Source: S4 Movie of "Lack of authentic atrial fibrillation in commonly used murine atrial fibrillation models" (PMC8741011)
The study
The authors profile several mouse models used to study atrial fibrillation, recording electrical activity in living mice, in isolated perfused hearts and in isolated atria, and ask how well each model represents the human arrhythmia.

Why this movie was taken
Mice lacking the kinase LKB1 in the heart (LKB1 flox/flox, αMHC-Cre) had been reported by others to have spontaneous atrial fibrillation. Here an isolated whole heart from such a knockout is perfused at 37°C with the membrane-potential dye Di-4-ANEPPS and filmed with a high-speed camera (2000 frames/s, 256 x 256 pixels for these hearts). Left: grey image of the heart, with colour overlaid for the processed dye signal (change in fluorescence, 'dF'); no colour scale is given. Right: signal traces (black, red, blue) from three points joined to the heart by lines, each with its own vertical scale, 46.70 ms per division; a dashed vertical line appears to be the time cursor. Chambers are not labelled in the frames, and the '10 uM' in the file label is not explained. Printed clock: 727.00 to 1191.50 ms, about 2 ms per movie frame. No scale bar.

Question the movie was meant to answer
Where and when does electrical excitation occur in the knockout heart, and how far does it spread?

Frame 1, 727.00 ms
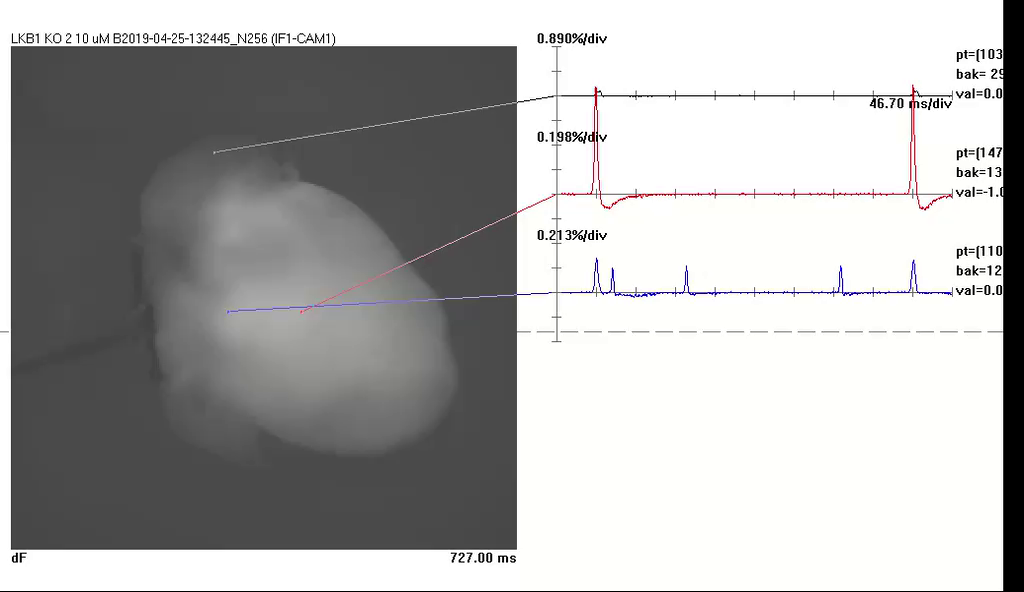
This is an isolated mouse heart, perfused to keep its myocytes alive and electrically active while Di-4-ANEPPS in their membranes reports voltage. Normally the sinus node fires, excitation crosses the atria through gap junctions, pauses at the AV node, then runs down the His-Purkinje system to activate the ventricles almost at once. The smooth, tapering mass is probably ventricle, and the irregular lobes around its base probably include atrium. Here αMHC-Cre has deleted LKB1, a kinase upstream of AMPK, from cardiomyocytes; the test is whether each excitation still travels through the whole heart or stays local.

At 727 ms the heart is electrically quiet: no activation signal overlies any region, so its myocytes are probably between beats.

The traces already plot the whole recording. The mid-ventricular site fires only twice, about 370 ms apart (roughly 160 per minute, slow for a mouse heart). The site nearer the base joins both events but fires three more times between them, so some excitations apparently fail to reach the mid-ventricle. The third site shows only small deflections near the shared beats, on a coarser scale. The brief spikes with slower undershoots suggest a differentiated signal, marking upstrokes rather than action potential duration.

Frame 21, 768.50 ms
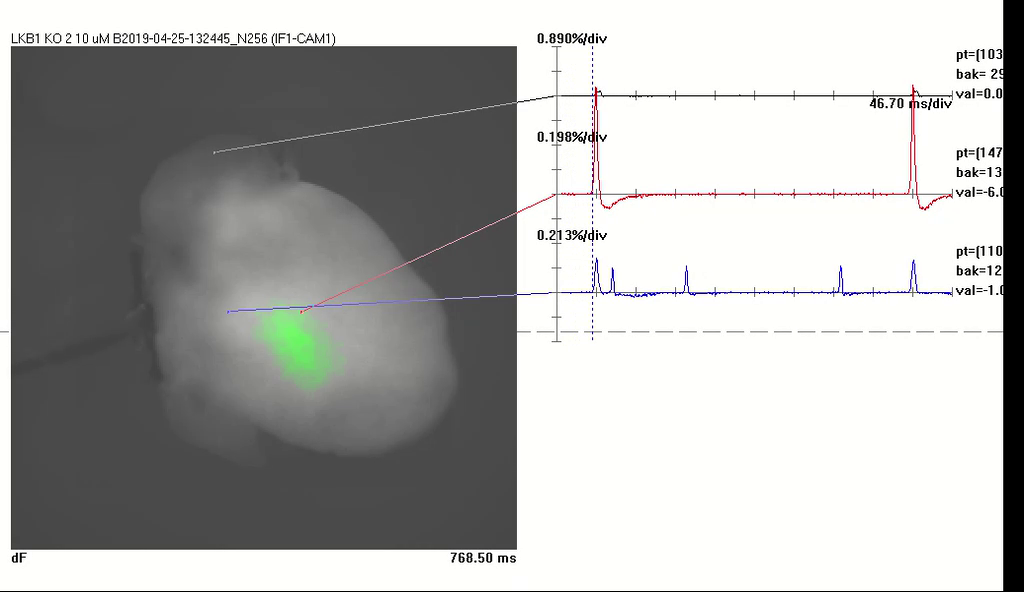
The resting interval ends as a patch of ventricular myocytes depolarizes. The heart stays electrically silent through 766.5 ms. By 768.5 ms, an oval area of the mid-ventricular surface carries the activation signal, while the surrounding muscle, the site nearer the base and the basal lobes do not. The mid-ventricular trace site lies at the patch's edge, and the cursor meets the foot of its upstroke, about 4 ms before the peak, so this is the start of the first shared beat.

In these myocytes, sodium channels are presumably opening and passing current to their neighbours through gap junctions. An isolated patch inside the ventricle fits epicardial breakthrough, where a Purkinje-driven wave surfaces from deeper muscle; in mapped normal mouse hearts the first left-ventricular breakthrough is usually apical but higher in about 30% (PMC7957598). A focal ventricular beat could look the same. The elongated shape may reflect faster conduction along the fibres.

No atrial activation appears in the preceding 41 ms. Isolated mouse hearts average a PR interval near 47 ms (PMC10663365), so an atrial beat could have come before the recording starts, or been hidden or too weak to register.

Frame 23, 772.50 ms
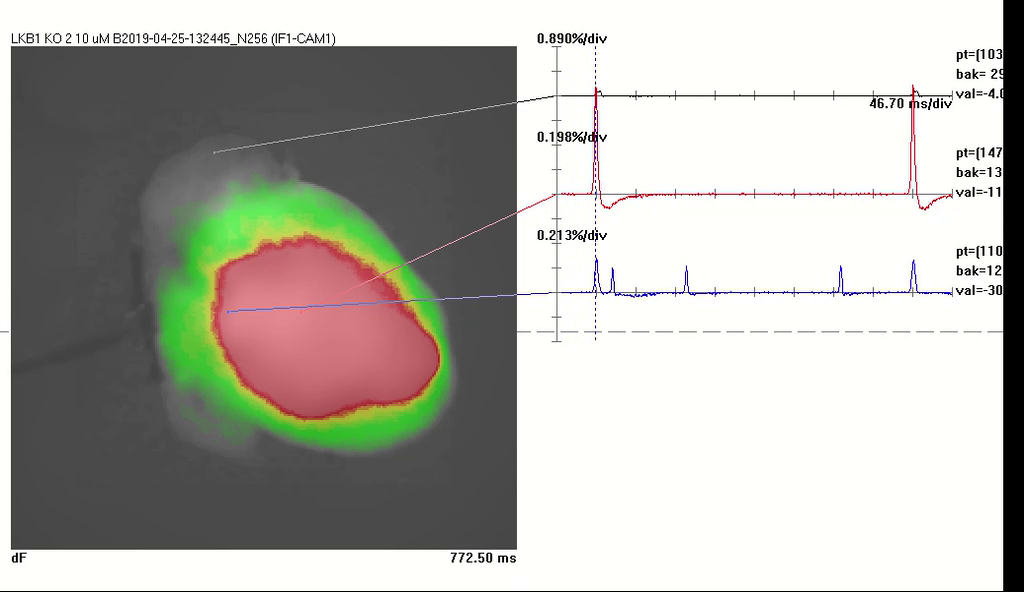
Within 4 ms, excitation sweeps across nearly the whole visible ventricular surface. At 770.5 ms the strong dye signal is still confined to the first patch, but weaker activation surrounds it and extends in a separate lobe toward the apex, perhaps a second breakthrough. By 772.5 ms these regions have merged, with the weaker signal reaching close to the ventricular margins.

Such rapid, nearly synchronous activation favours delivery by the His-Purkinje network at several points over slow cell-to-cell spread from one ectopic focus, though an ectopic beat that enters the Purkinje system could look similar. Gap junctions between the myocytes would then fill in the intervening muscle.

The site nearer the base follows the mid-ventricular site by only about 1 to 2 ms and now lies within the strongly activated muscle, so it reports this ventricular beat. The upper basal lobe, probably atrial, stays without strong overlay, and its trace site barely deflects. So far, this excitation is broadly ventricular.

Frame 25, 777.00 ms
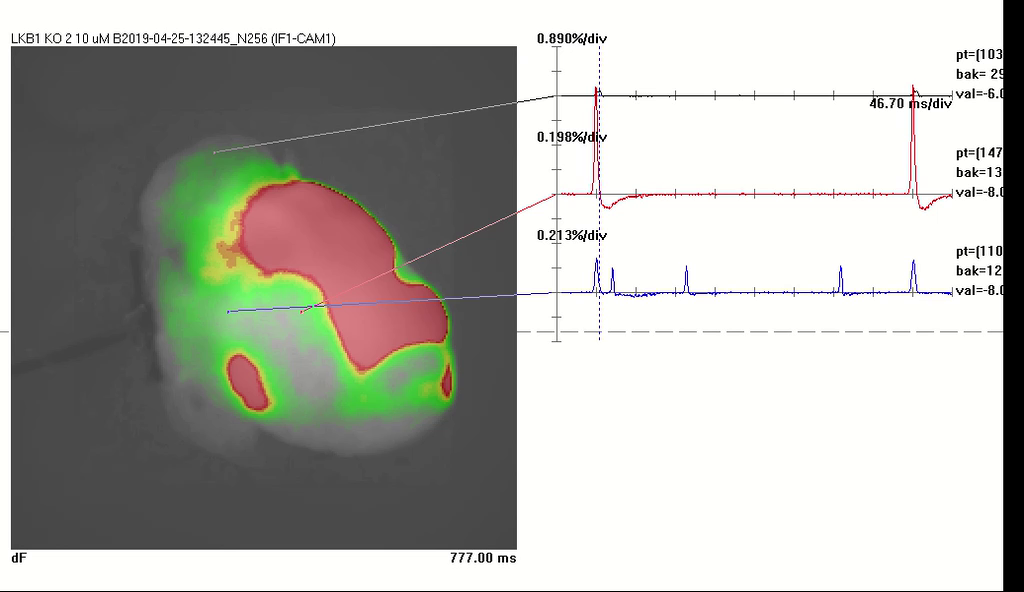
Excitation is finishing its sweep of the ventricle. Strong activation first extends toward the base and along one flank, then by 777 ms clears from the mid-ventricular muscle that fired earliest. It lingers along that flank and near the apex, plus a small island near the opposite basal margin. These myocytes are among the later ones to depolarize, since cells excite in turn as current reaches them.

Both ventricular traces are back near baseline after only a few milliseconds. If the signal is differentiated, the cleared muscle has completed its upstroke and remains depolarized. Full repolarization this soon would be surprising, because mouse ventricular action potentials usually last tens of milliseconds.

Weak signal now enters the upper basal lobe, and its small deflection reaches its maximum. That deflection has been growing since 770.5 ms, in step with the spreading ventricular wave. Such timing is too early for retrograde conduction through the AV node; scattered ventricular fluorescence or underlying basal ventricle is likelier. In this study's control heart, the atrial trace likewise shows a second, smaller deflection exactly with the ventricular beat.

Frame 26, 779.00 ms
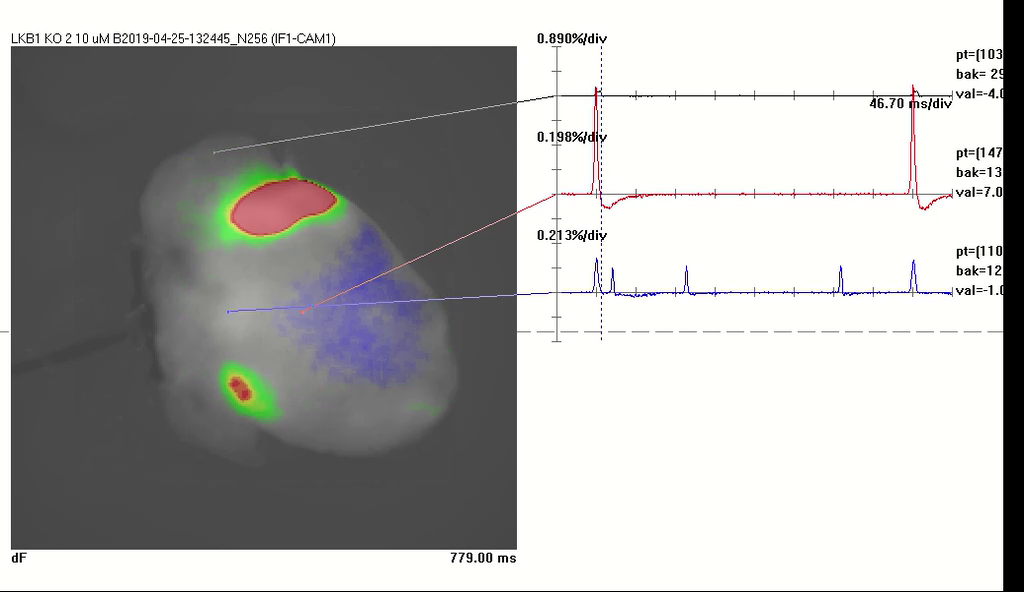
The ventricular wave is ending at the base, while muscle that fired earlier starts to leave its upstroke. Strong activation has shrunk to a basal patch beside the upper lobe and a small island at the opposite basal margin; the flank and nearly all of the apical region have cleared. Mid-ventricle first and base last, within about 10 ms, fits His-Purkinje delivery: isolated mouse ventricles normally activate from apex to base with a QRS under 10 ms (PMC7953022). An ectopic beat using that network remains possible.

The mid-ventricle and adjoining flank now carry an overlay of opposite sign, matching the start of the mid-ventricular trace's undershoot. In a differentiated signal, this would mean falling voltage. Mouse ventricular myocytes repolarize early and fast, through transient outward potassium current that 4-aminopyridine blocks (PMC7953022). This probably contributes, but filtering or early contraction could also produce the dip.

The upper lobe's weak signal fades as the nearby ventricular activation shrinks, favouring scattered ventricular light over atrial firing.

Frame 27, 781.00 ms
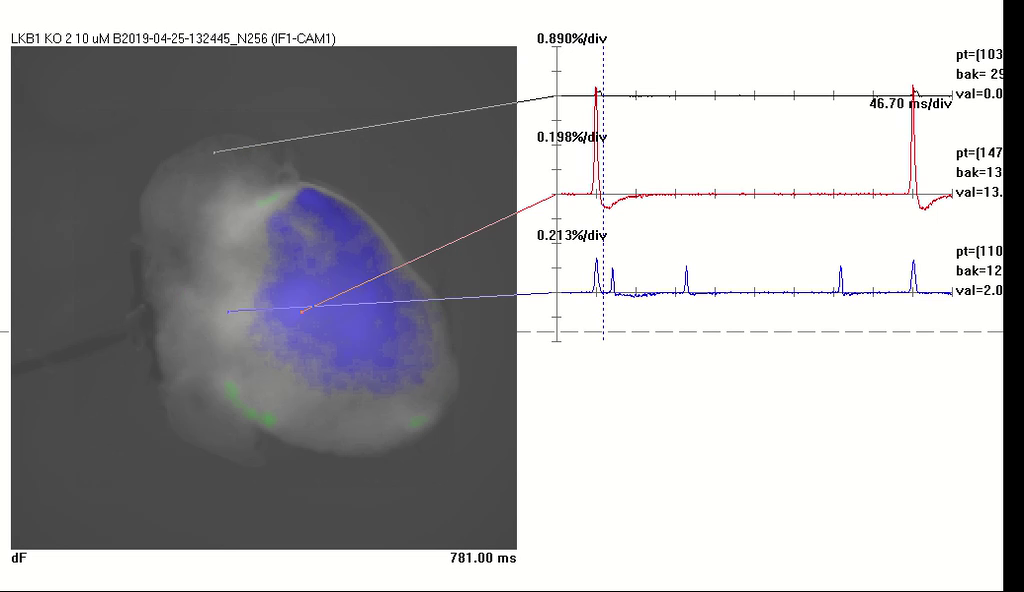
The ventricular myocytes have almost finished depolarizing, after a sweep of about 12 ms from the first mid-ventricular patch. Strong activation has gone from the base, leaving only faint remnants along the opposite basal margin and near the apex.

The opposite-sign signal now spreads from mid-ventricle to the upper base, including some muscle still strongly activated 2 ms ago. It does not simply repeat the order of excitation: the flank turned as early as the mid-ventricle although it fired later, while the base follows last. So most of the ventricle dips nearly together. Contraction usually lags depolarization by several milliseconds, so it poorly explains the newest basal dip; early repolarization by transient outward potassium current, or signal filtering, fits better. A similar dip follows the ventricular beat in this study's control heart, so it is not peculiar to the knockout. The site nearer the base barely dips, but its upstroke signal was also much smaller.

That site's trace fires again about 10 ms ahead, less than 20 ms after this beat. Ventricular muscle would probably still be refractory, so that spike may come from atrial tissue sharing the light path.

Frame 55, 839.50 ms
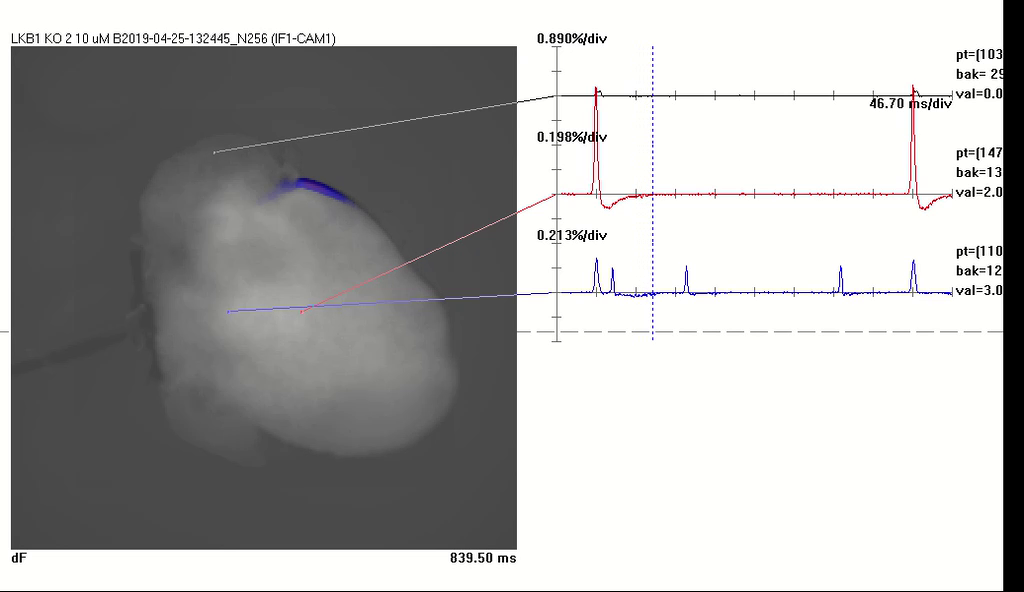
A tiny group of myocytes fires alone while the ventricle recovers. At 791.5 ms a compact activation spot appears at the trace site nearer the base, on that trace's second spike; at 793.5 ms it is larger and its centre lies slightly farther along the base toward the lower lobe, and by 795.5 ms it is gone. The mid-ventricular and upper-lobe traces do not respond, so the excitation moves at most a short way before it stops. If these cells are ventricular, refractory neighbours could block spread, since mouse ventricle stays refractory for about 38 ms (PMC10663365); if atrial, poor coupling or scarring could isolate them.

Just before this, from 785 to 789.5 ms, a weak activation-sign spot appears near the apex on the lower ventricular margin. It may be the last ventricular muscle to fire, or wall movement, because the sign reverses there within milliseconds.

The opposite-sign ventricular signal breaks up by 799.5 ms and has essentially gone by 810 ms, about 40 ms after the first upstroke. It leaves the late-firing flank first and lingers where the beat began, so recovery does not retrace activation.

The band along the upper ventricular margin is probably contraction: it outlasts an upstroke, disappears at 810 ms, then returns with opposite sign, as expected when the wall shifts and relaxes.

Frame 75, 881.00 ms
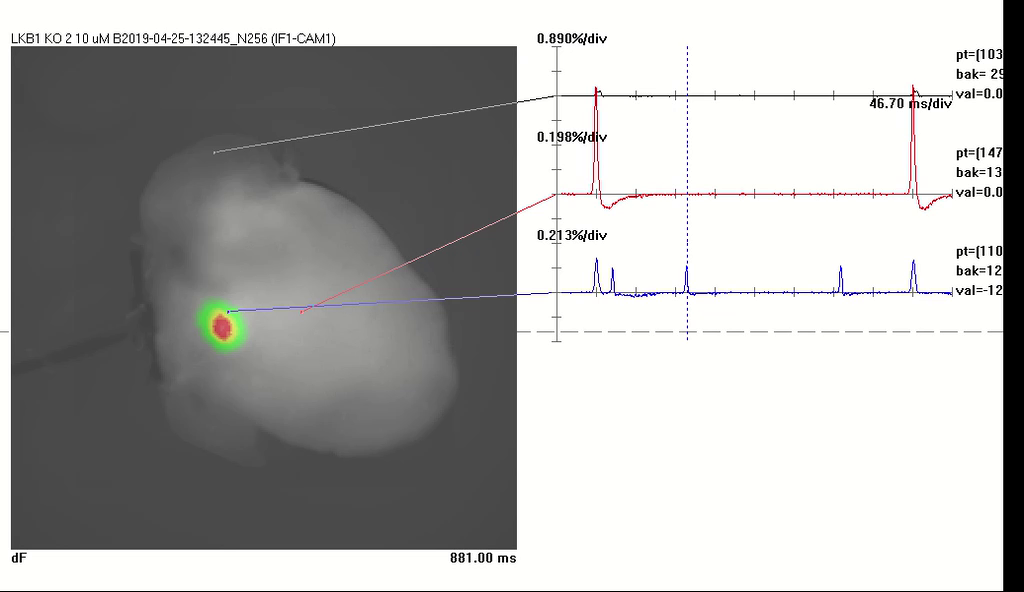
The same small region fires again, about 88 ms after its last solo event, and once more the rest of the heart does not follow. At 874.5 ms the surface is silent. Faint activation appears at 877 ms just to the upper-lobe side of the trace site nearer the base, becomes a strong compact spot around that site by 879 ms, and at 881 ms is centred farther along the base, toward the lower basal lobe. The myocytes therefore probably fire in sequence over a short distance. The mid-ventricular and upper-lobe traces stay flat.

This weakens the refractory-neighbour explanation: the ventricle fired over 100 ms ago and should be excitable again. The path runs along the probable atrioventricular border, so an atrial edge insulated from ventricle by the fibrous ring becomes likelier. Poorly coupled or damaged ventricular cells remain possible.

The next spike ahead comes about 182 ms later, roughly twice this interval, perhaps a local pacemaker with a skipped beat.

The upper-margin band faded by about 860 ms, as expected if the wall had finished relaxing.

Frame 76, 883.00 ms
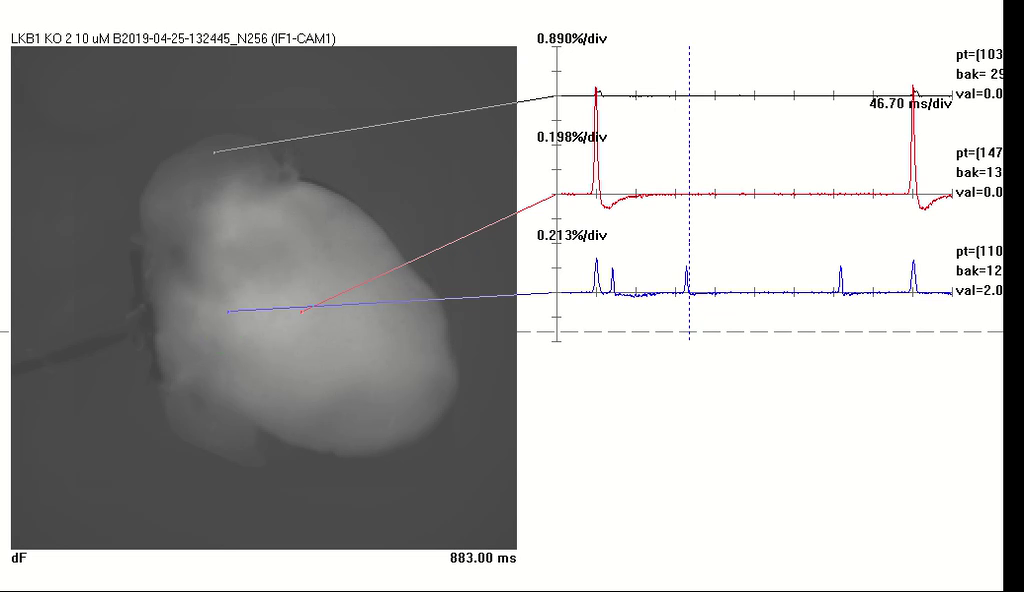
The small group of myocytes finishes its upstroke, and the excitation dies after a short run along the base. Within 2 ms the spot vanishes, leaving only a barely detectable remnant at its leading end, toward the lower basal lobe. The trace from that site is back near baseline, while the mid-ventricular and upper-lobe traces stay flat. If the signal is differentiated, its loss means the voltage has stopped rising, so these cells are probably still depolarized.

In wild-type mouse ventricle a paced wave travels at about 0.34 m/s along the fibres (PMC3106008), some 0.7 mm in 2 ms, and should appear as activation moving into neighbouring muscle. None enters the visible ventricle, so propagation fails locally or the cells are insulated from it. Loss of cardiac LKB1 has been reported to lower the sodium-channel gene Scn5a, and loss of atrial AMPK downstream lowers connexins and adds fibrosis (PMC9089788); either could cause failure, but the movie cannot identify the cause. Excitation could also continue out of view, or in atrial wall too thin or dim to register.

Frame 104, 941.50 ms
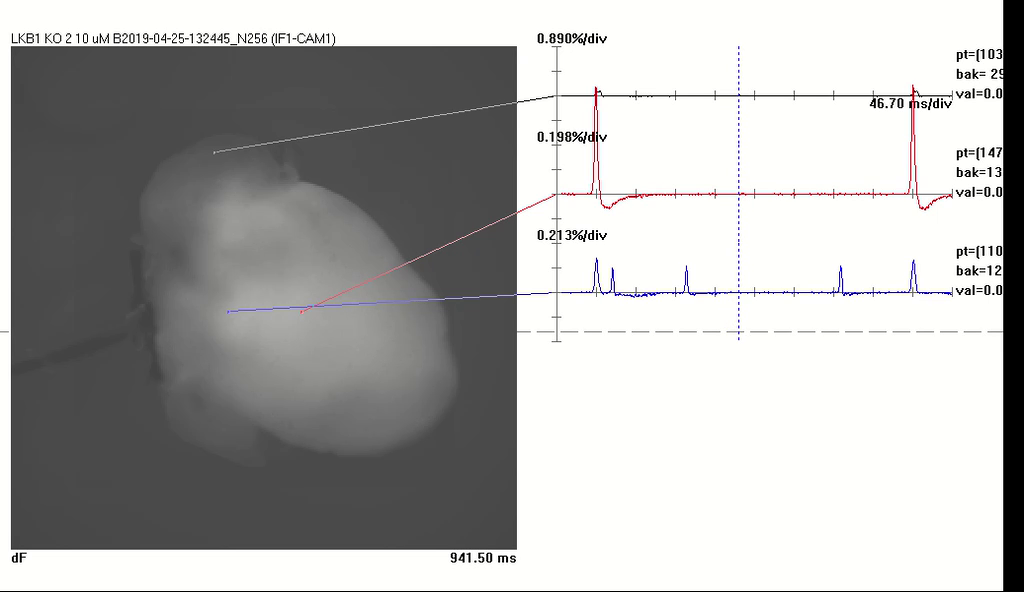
The heart is electrically silent from 883 to 941.5 ms, and that silence shows that the local firing did not trigger a delayed ventricular beat. No activation signal appears over either chamber and all three traces stay near baseline, apart from a slight dip at the site nearer the base that probably reflects those few cells repolarizing.

If the small group is atrial, its impulse could have reached the AV node out of view. The PR interval in isolated mouse hearts averages about 47 ms with a spread of 10 ms (PMC10663365), yet the ventricle is still quiet 60 ms after the spot fired. Refractory ventricle is now an unlikely reason, because the last ventricular beat was about 170 ms ago. The impulse probably died before the node, or the node blocked it; unusually slow conduction is not yet excluded. The heart wall also shows no band of movement like the one that followed the full beat, so too little muscle was probably recruited to shift it.

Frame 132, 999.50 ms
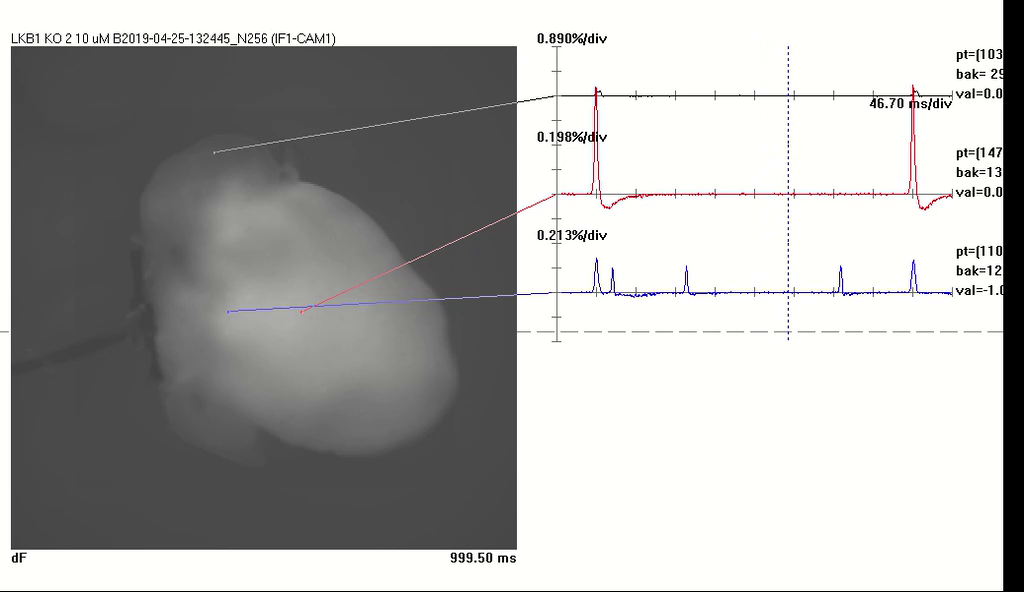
The heart stays electrically silent through 999.5 ms, so the small group of myocytes misses the beat its earlier rhythm predicted. Its last two solo firings were about 90 ms apart, and a regular local pacemaker would have fired again near 970 ms. Instead, no activation appears beside its trace site, and that trace stays flat until the spike about 60 ms ahead. If a pacemaker cell did fire on schedule, its impulse probably failed before reaching these myocytes (exit block). Irregular firing is equally possible, because two intervals cannot establish a rhythm.

More than 110 ms of quiet also argues against continuous fibrillation in the tissue that this recording can detect, since fibrillating mouse atria typically reactivate every few tens of milliseconds. Thin or hidden atrial wall could still be active. The ventricle, now about 230 ms past its last beat, should have recovered its excitability, so it is probably resting for lack of a conducted impulse or escape beat.

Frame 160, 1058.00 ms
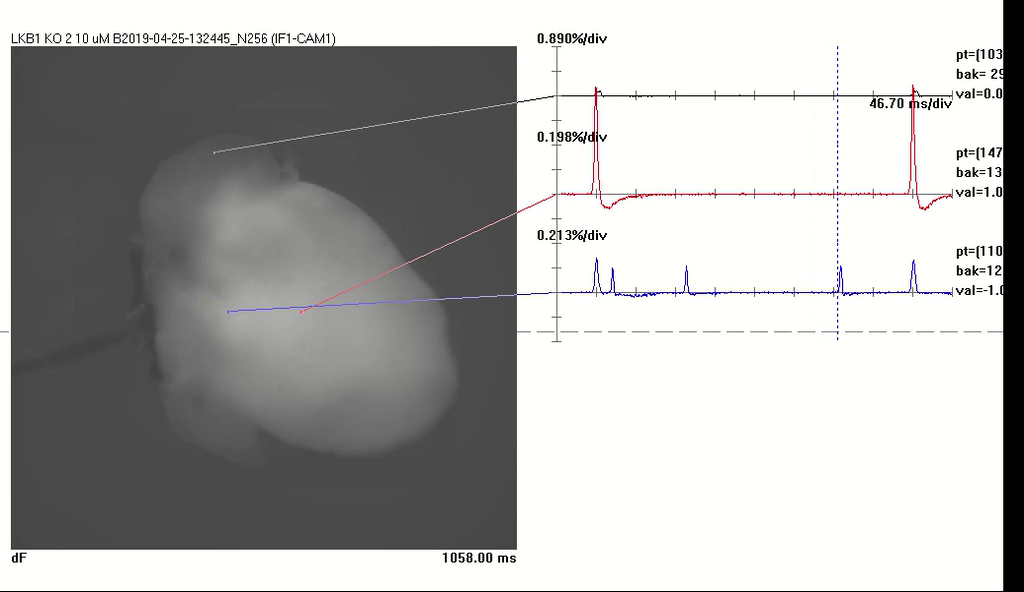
The heart remains at rest through 1058 ms, just before the small group of myocytes fires again. No activation appears over any chamber, and the cursor sits 3 to 4 ms ahead of that site's next spike. The gap since its last firing will therefore be about 180 ms, twice the earlier 90 ms. This modestly favours a regular pacemaker with one blocked impulse, though irregular firing could give the same ratio by chance.

The site's baseline is flat right up to the spike, so these cells show no slow pacemaker-like depolarization. They may be driven by an impulse from an unseen source, but a differentiated signal would hide a gradual ramp, so they could also be the pacemaker.

The ventricle has now been silent for nearly 290 ms, longer than a typical isolated mouse heart's cycle. It should be excitable, so whether the coming local firing spreads will again test conduction rather than refractoriness.

